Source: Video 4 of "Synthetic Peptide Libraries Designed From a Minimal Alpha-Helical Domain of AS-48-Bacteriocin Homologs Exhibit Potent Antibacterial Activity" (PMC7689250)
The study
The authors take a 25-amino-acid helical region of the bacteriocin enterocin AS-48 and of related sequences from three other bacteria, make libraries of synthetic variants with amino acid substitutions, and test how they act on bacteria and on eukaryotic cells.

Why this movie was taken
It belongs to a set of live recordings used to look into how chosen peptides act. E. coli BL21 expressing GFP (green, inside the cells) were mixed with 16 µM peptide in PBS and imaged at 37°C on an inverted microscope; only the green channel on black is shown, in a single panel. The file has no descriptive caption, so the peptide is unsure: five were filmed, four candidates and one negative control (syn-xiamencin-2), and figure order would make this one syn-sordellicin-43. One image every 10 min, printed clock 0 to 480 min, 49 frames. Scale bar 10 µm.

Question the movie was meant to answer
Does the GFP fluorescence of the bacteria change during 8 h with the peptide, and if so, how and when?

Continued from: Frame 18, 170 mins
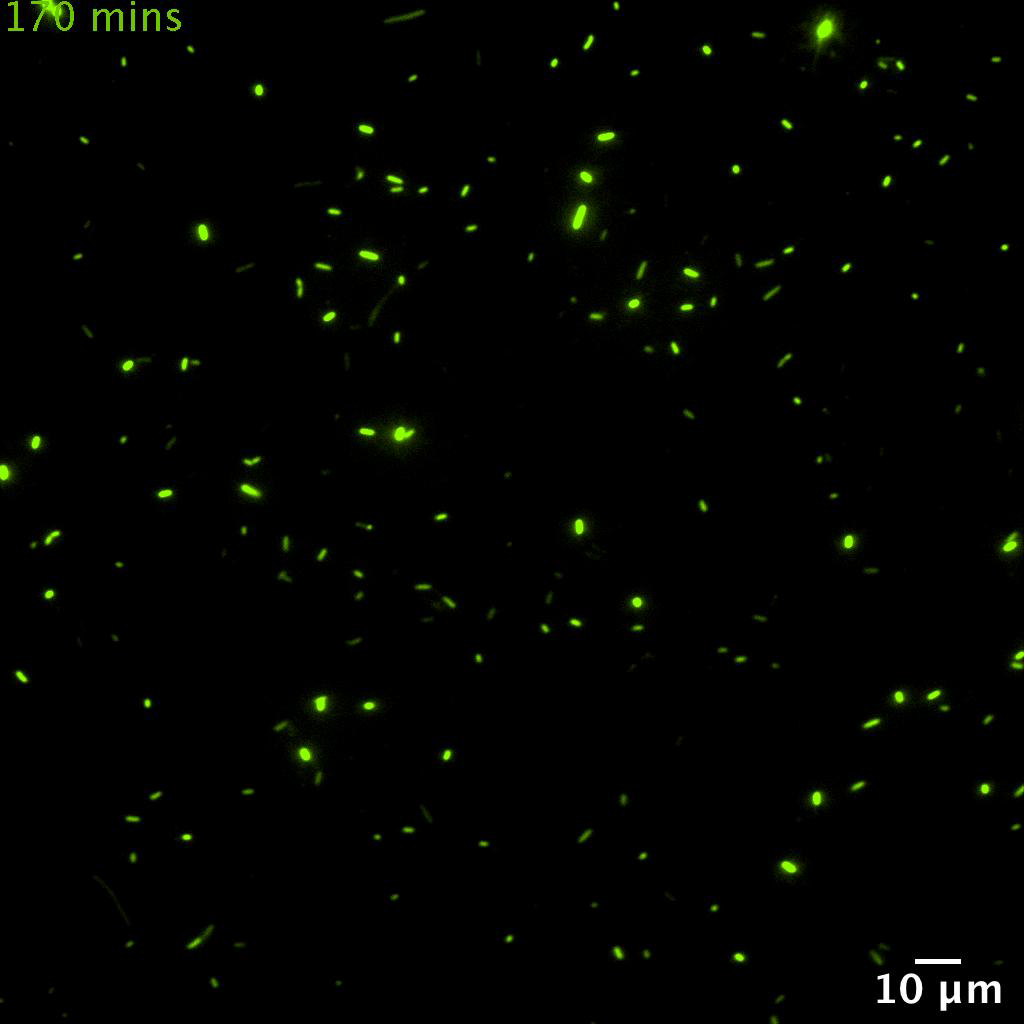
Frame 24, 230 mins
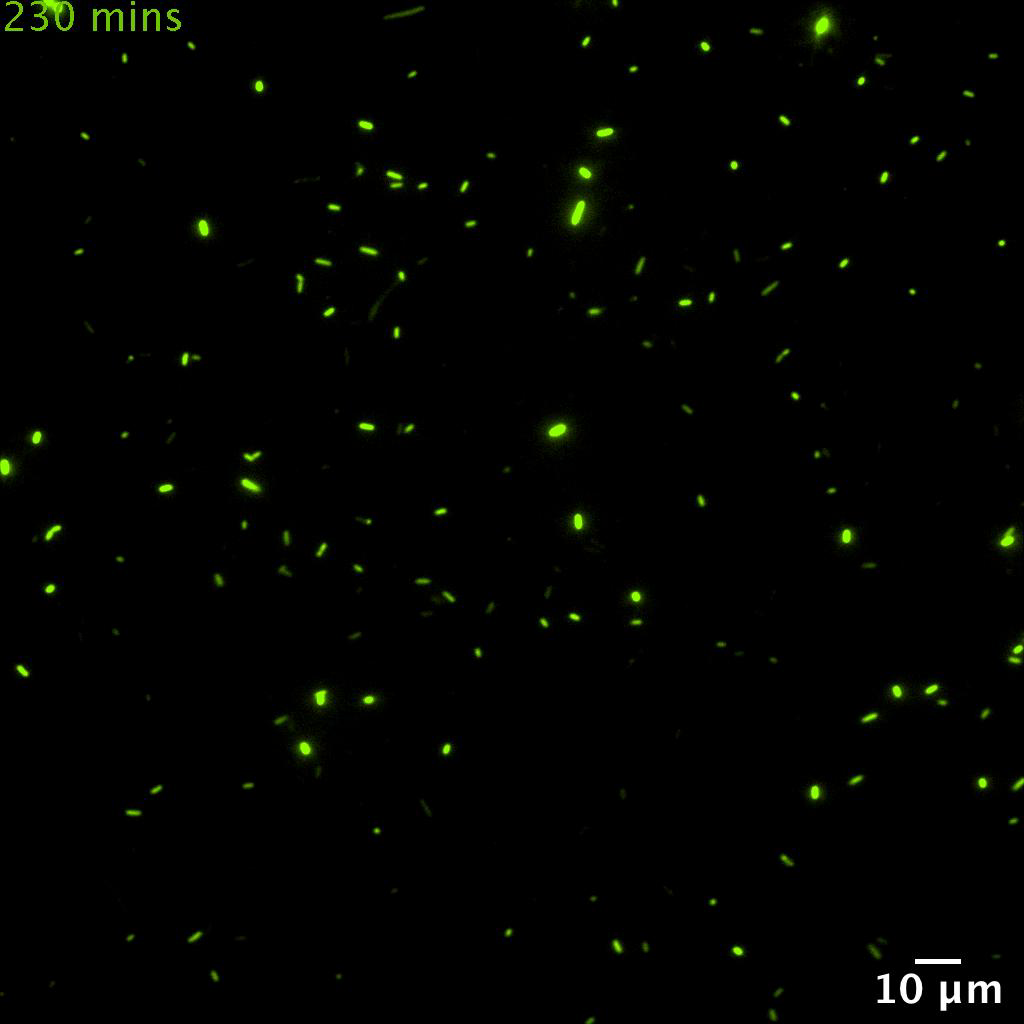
GFP loss goes on asynchronously but more slowly, about 3% of the cells per 10 minutes, and roughly half of the failing cells leave dim bodies behind, so envelope breach looks more convincing than detachment for these. Between 190 and 200 minutes the bright round cell in the central pair falls to a faint body, while the rod pressed against it stays in place. In the right-hand group, one bright rod is sharply reduced between 200 and 210 minutes, leaving a barely visible remnant. A nearby rod instead dims over 10–20 minutes and then fades out, suggesting a smaller or gradually widening breach.

The lower-left filament is practically empty by 190 minutes, so residual GFP need not plateau: it can keep leaking, or bleach in the emptied cell. Movement still confuses the count, because a very bright cell settles right of the central pair by 190 minutes.

Many rods, including the bright trio in the upper field, retain GFP. A few do more: several attached rods, steady until about 200 minutes, are 10–40% brighter by 230 and slightly longer, while most others do not change. New GFP synthesis could do this; the gain is still small, and unequal peptide binding may have spared these cells.

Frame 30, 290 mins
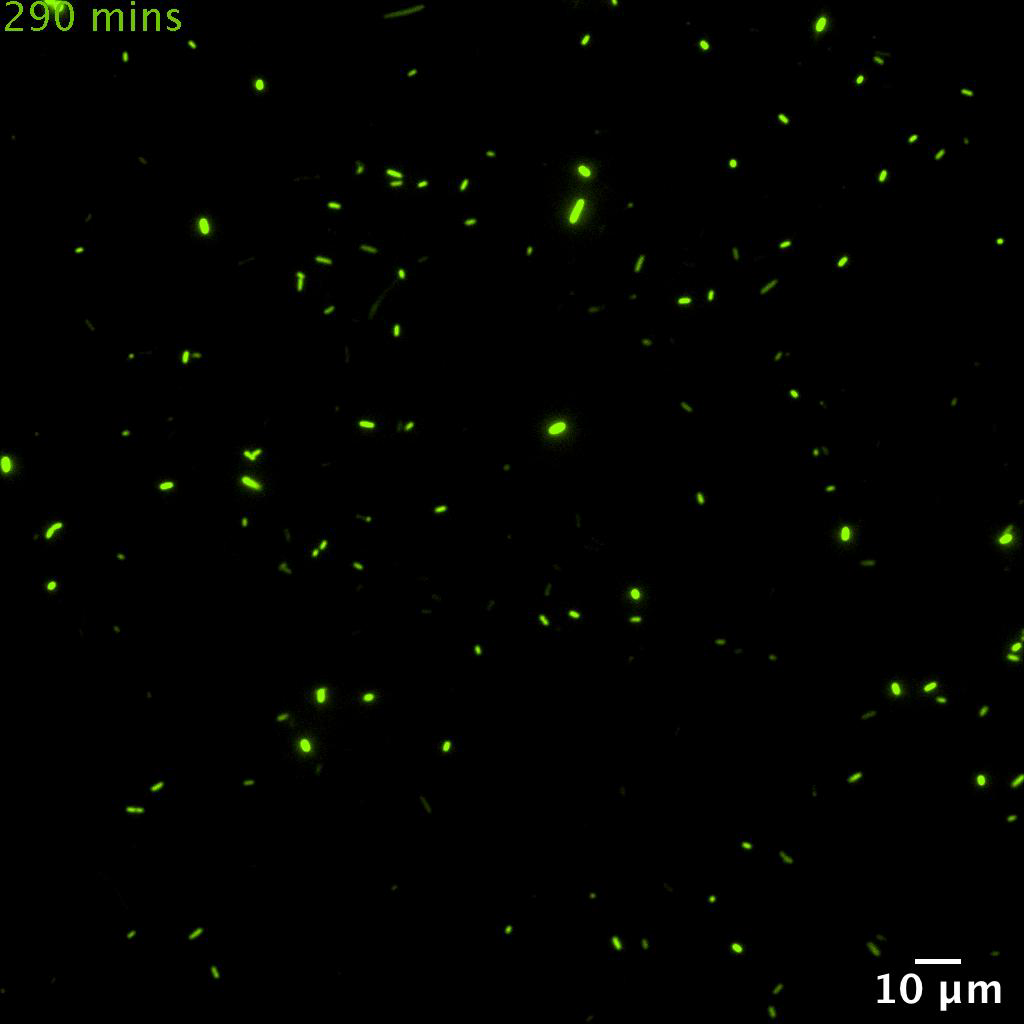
The cells still fail one at a time, and a common pattern is now a fast drop in GFP followed by a plateau. A bright rod above the curved filament starts to dim by 230 minutes, falls to about half by 240, then keeps nearly the same low signal, place and angle to 290. That supports a sudden envelope breach that leaves some GFP behind, probably trapped or bound inside the remaining wall. A nearby rod instead fades over about 30 minutes, as if through a smaller breach.

Large cells also empty abruptly: the bright cell below the central one is gone by 240 and one in the right-hand group by 260, each leaving only a faint body. The top rod of the upper trio holds until 280, then almost vanishes by 290, so earlier retention did not mean resistance.

A small group moves the other way. About ten attached rods gain some 30–60% more GFP between 230 and 290 minutes, and several lengthen slightly, while most neighbours stay level. A rod at left of centre resolves into two bodies by 240, and the pair is longer and about a third brighter by 290. This fits slow growth and GFP synthesis along an existing septum. A rod newly settled at lower right by 270 shows that cells still move.

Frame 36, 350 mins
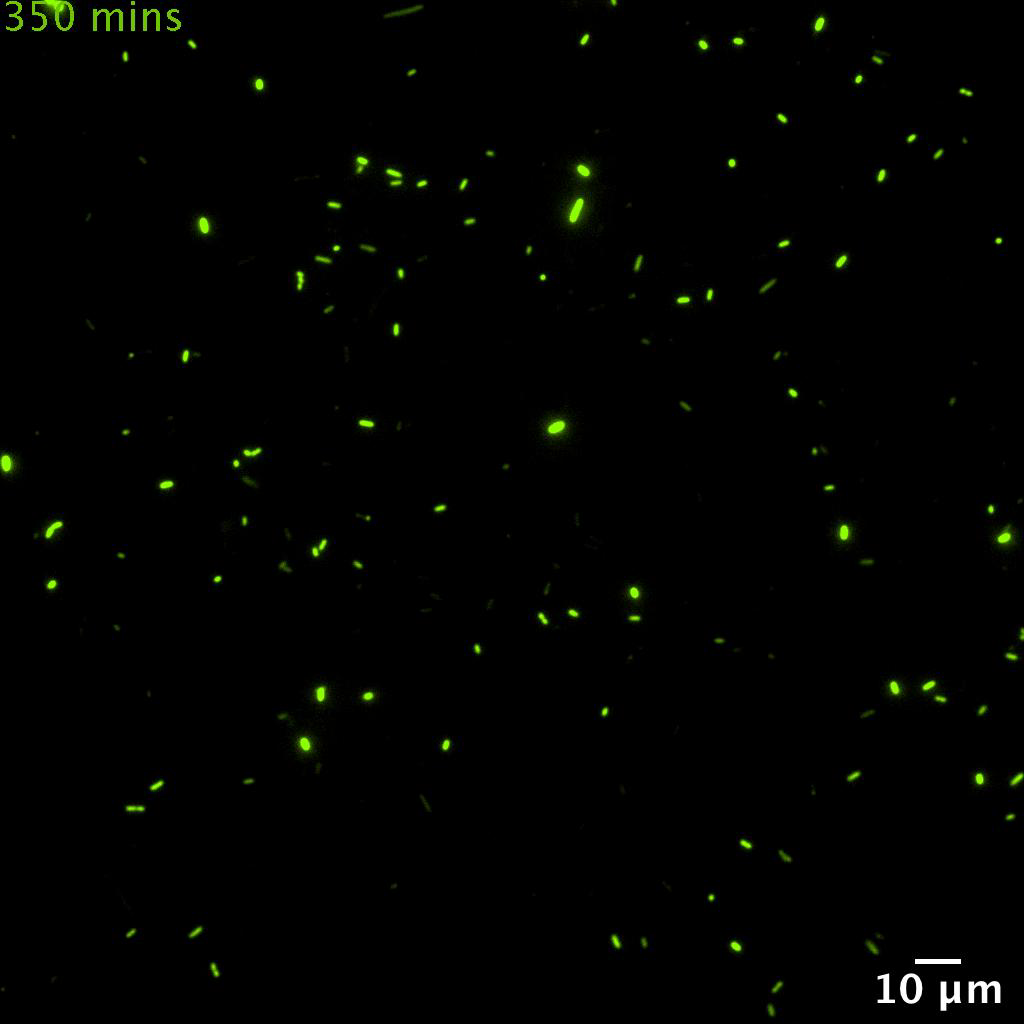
The envelope of one more bright cell fails abruptly. The rod beneath the V-shaped group left of centre is bright at 290 minutes, falls to a faint body by 300, and stays faint in the same place to 350. The already dim curved filament also drops to a trace by 300, while the round cell at its tip stays bright, so these two do not share one open cytoplasm.

Most other survivors hold their GFP, and losses have become sparse, fewer than one cell in ten over the hour. Small bright cells keep settling, including one by the upper row by 330 minutes, so counts now understate breaches. The V-shaped group becomes a pair by 310 as a round cell appears beside it, probably a member that shifted.

About one attached survivor in ten now grows: these rods lengthen by more than a tenth and gain 20–90% more GFP, step by step, while the majority stay level. Several show two or three bright lobes. Tilting could lengthen an outline, but it would not raise a cell's total GFP frame after frame, so septating cells that make new protein fit better than cytoplasm condensing in stressed cells.

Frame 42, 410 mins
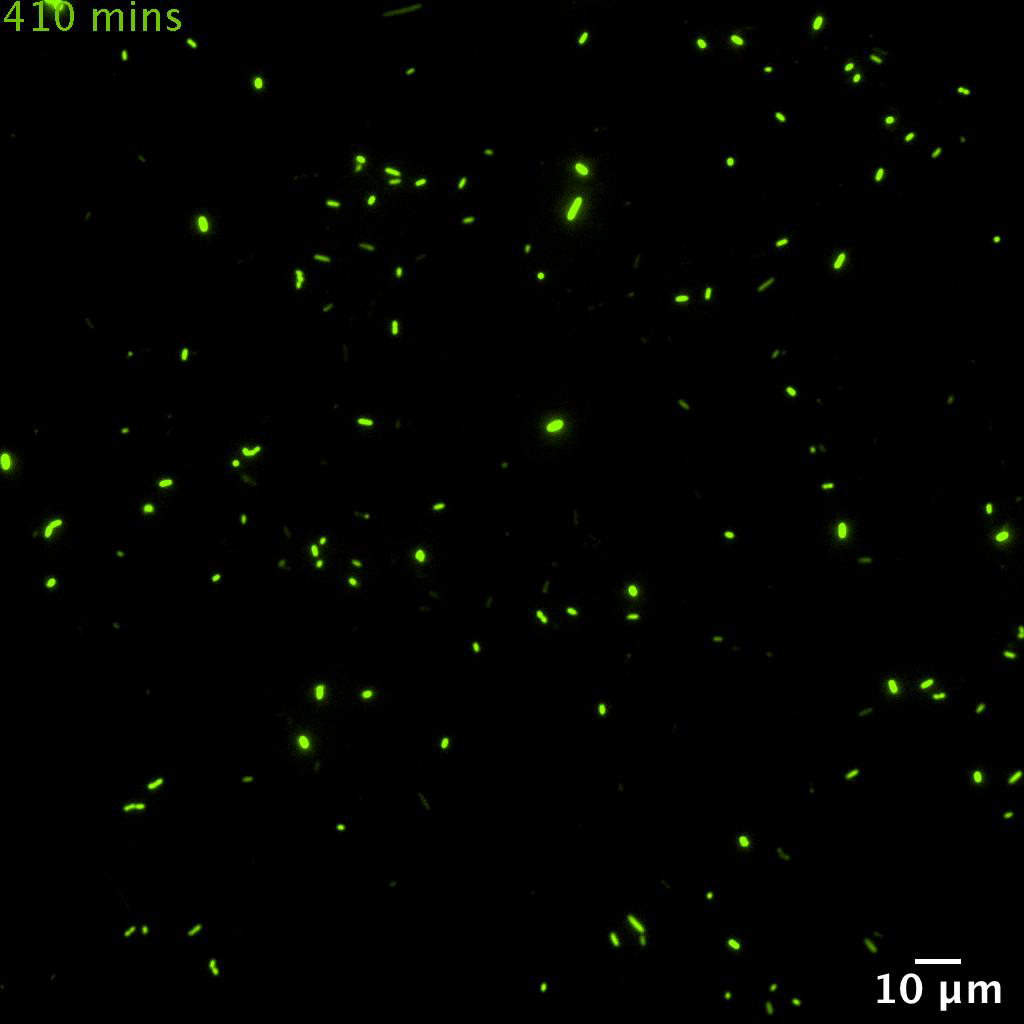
The population now gains slightly more GFP-bearing cells in the field than it loses, because cells still in suspension settle. Bright short cells appear at previously empty spots, including one left of centre by 400 minutes and others among the upper-right cells. A long rod lands beside the lower pair by 370. Hazy patches present for a single frame fit cells drifting above the focal layer. Settled cells with intact GFP show that some also held it in suspension, so the rising count is not recovery of emptied cells.

Envelope failure is now rare, about 1% of cells per 10 minutes: the rod below and right of the large upper rod fades in place to a sixth of its signal over some 40 minutes, a slow leak, and a small round cell above its neighbour vanishes by 370, perhaps detaching.

Growth is now plain. About one attached survivor in six lengthens and gains more than a fifth in GFP over the hour, while most others stay level. One rod at the lower right, which has brightened and lengthened steadily since about 200 minutes, is constricted at 380; at 390 a cell half as bright lies in its place and a second short one nearby. This is probably a division, with the daughter pushed or drifted aside. Nutrients leaked from dead cells are a likely source.

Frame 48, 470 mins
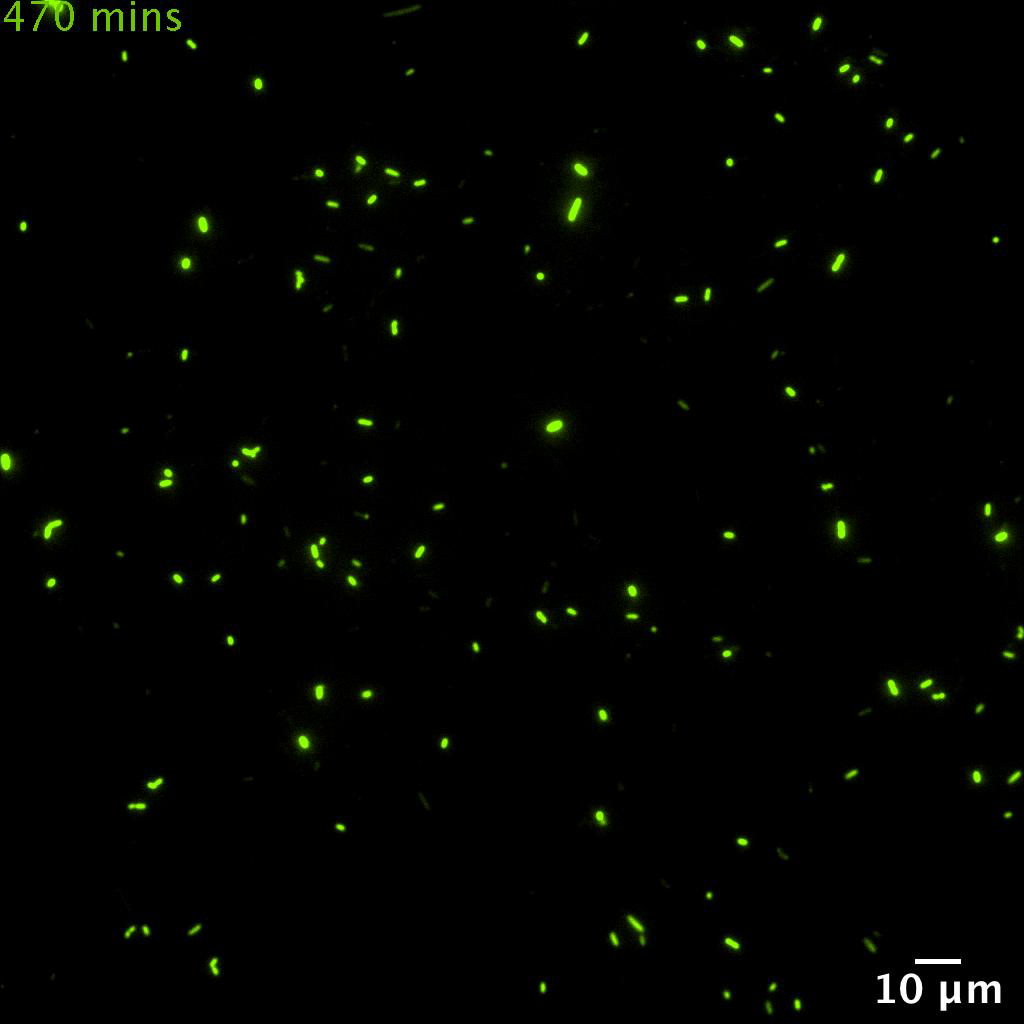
A minority of the surviving cells is growing slowly while the rest simply keep their GFP. The large rod at right centre lengthens from about 5 to 6 µm and starts to constrict, the rod at the left of the lower-right trio is longer and pinched, and the V-shaped pair has gained a third lobe. About one attached cell in six lengthens over this hour and gains total GFP with it, which tilting cannot mimic, so this is growth with new protein, probably fed by dead neighbours. In carbon-starved E. coli, about eight dead cells can support one new cell (PMC7273699), and far more have emptied or gone here. Tilting still explains some shapes: the round cell below centre lies down as a rod by 450 minutes.

Envelope failure is rare but continues. In the upper row, one rod darkens between 420 and 430 minutes and another by 440, and a short rod at the lower left is steady until 460 and nearly dark at 470; each leaves a faint body.

Suspended cells still settle with intact GFP. A haze beside a left-hand rod at 460 is followed by a sharp cell touching it at 470. Nearly eight hours of peptide exposure therefore leaves a GFP-retaining fraction, part of it growing.

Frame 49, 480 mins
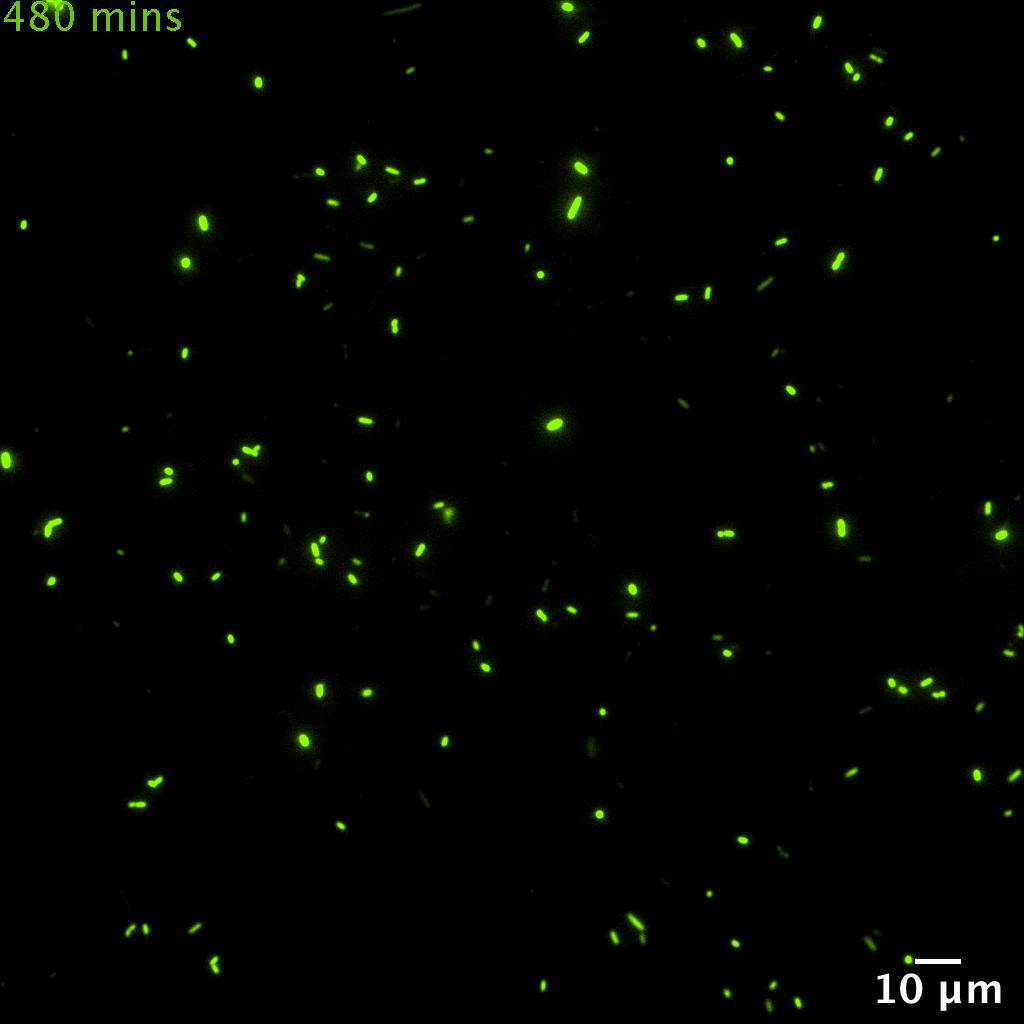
The survivors keep their GFP to the end, and the clearest single sign of cell division appears. The rod at the left of the lower-right trio, longer and pinched at 470 minutes, is now two short, separate bodies, both bright and lying along the line of the old rod. This fits daughter cells parting at a finished septum, probably on nutrients from dead neighbours. Replacement by two drifting cells is now unlikely, because this rod has been lengthening and constricting for hours.

Other shape changes look like loose attachment: a rod below centre becomes a small round cell, probably standing on end, while another turns in place. Suspended cells still settle with GFP intact, including one beside the scale bar, and a haze by a left-of-centre rod is probably another drifting in. No bright cell darkens in place; one small, already dim cell fades almost out.

Over 8 hours, then, GFP was lost mostly early and cell by cell, usually within one frame but sometimes over tens of minutes. About a fifth of the cells followed from 290 minutes lengthened and gained at least half as much GFP again, so part of the retaining fraction is alive and growing. Without an identified control, the peptide's share of the losses remains unproven.

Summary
E. coli BL21 hold soluble GFP behind an intact inner membrane, so brightness reports protein retention; only a gain in GFP speaks for living cells. The added peptide comes from a membrane-active helix, so it could open that barrier. At 0 min, hundreds of rods and a few filaments retain GFP. Losses begin in the first 10 min: about one cell in ten goes per 10 min through 60 min, while neighbours stay bright. The rate falls to about 5% by 170 min, 3% by 290 min and 1% later. Arrivals are far too few to balance the early losses, but some cells probably detach. Others dim in place, abruptly (110–120, 290–300 min) or over tens of minutes (the upright rod at 80–130, the lower-left filament after 150 min), which fits envelope breaches of different size. From about 300 min suspended cells settle and slightly outnumber losses. From about 200 min some attached survivors gain GFP, lengthen and constrict; one probably divides at 380–390 min and one at 470–480 min. Dead neighbours probably feed them.

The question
Yes, the fluorescence changes, in two phases. First, bright cells fall from about 540 at 0 min to 370 at 30, 160 at 170 and about 115 at 350 min, one at a time. The shared dimming of the first 30 min is not leakage: cells that persist regain their peak brightness by about 90 min as focus returns. Second, the count rises only to about 124 by 480 min, but whole-field signal grows by about half after 300 min. New arrivals contribute, and so does growth: about 20 of 95 attached cells followed from 290 to 480 min gain more than 50% GFP and 20% length, while the rest stay level on average, which argues against bleaching or lamp drift. The series' recordings 1–3 also lose cells: recording 1 loses most within 30 min, recording 2 hardly any for 50 min and about half by 480 min, recording 3 about three quarters by the end. I could not tell which, if any, is the negative control, and this movie's peptide is unsure, so it cannot show that this peptide caused the loss.

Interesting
1. Failing cells follow different courses. Some fall within 10 min to a low signal held for 50 min or more; others leak away over 30–50 min. GFP may be trapped in a collapsed cytoplasm, or breaches may differ in size or reseal. I am fairly confident of the patterns, less of the cause. Imaging every second with propidium iodide and a membrane dye would test this.

2. The chance of failure is highest at the start and falls steadily, leaving a fraction that keeps its GFP. Cells killed by the peptide LL37 soak it up and spare the rest (PMC6298785); here the cells may instead differ in envelope state. The decline is clear; the cause is a guess. Labelled peptide, varied cell density and a second dose would separate these.

3. A minority of survivors resumes growth after a lag of about 200 min, although PBS supplies no carbon or nitrogen source. Carbon-starved E. coli can live on dead cells, about eight per new cell (PMC7273699), and far more are lost here. Confidence in growth is high, because total GFP and length rise together for hours and the same measurement finds almost no growing cells in the other three recordings; confidence in the food source is moderate. Washing away released material, and plating for colonies, would test it.

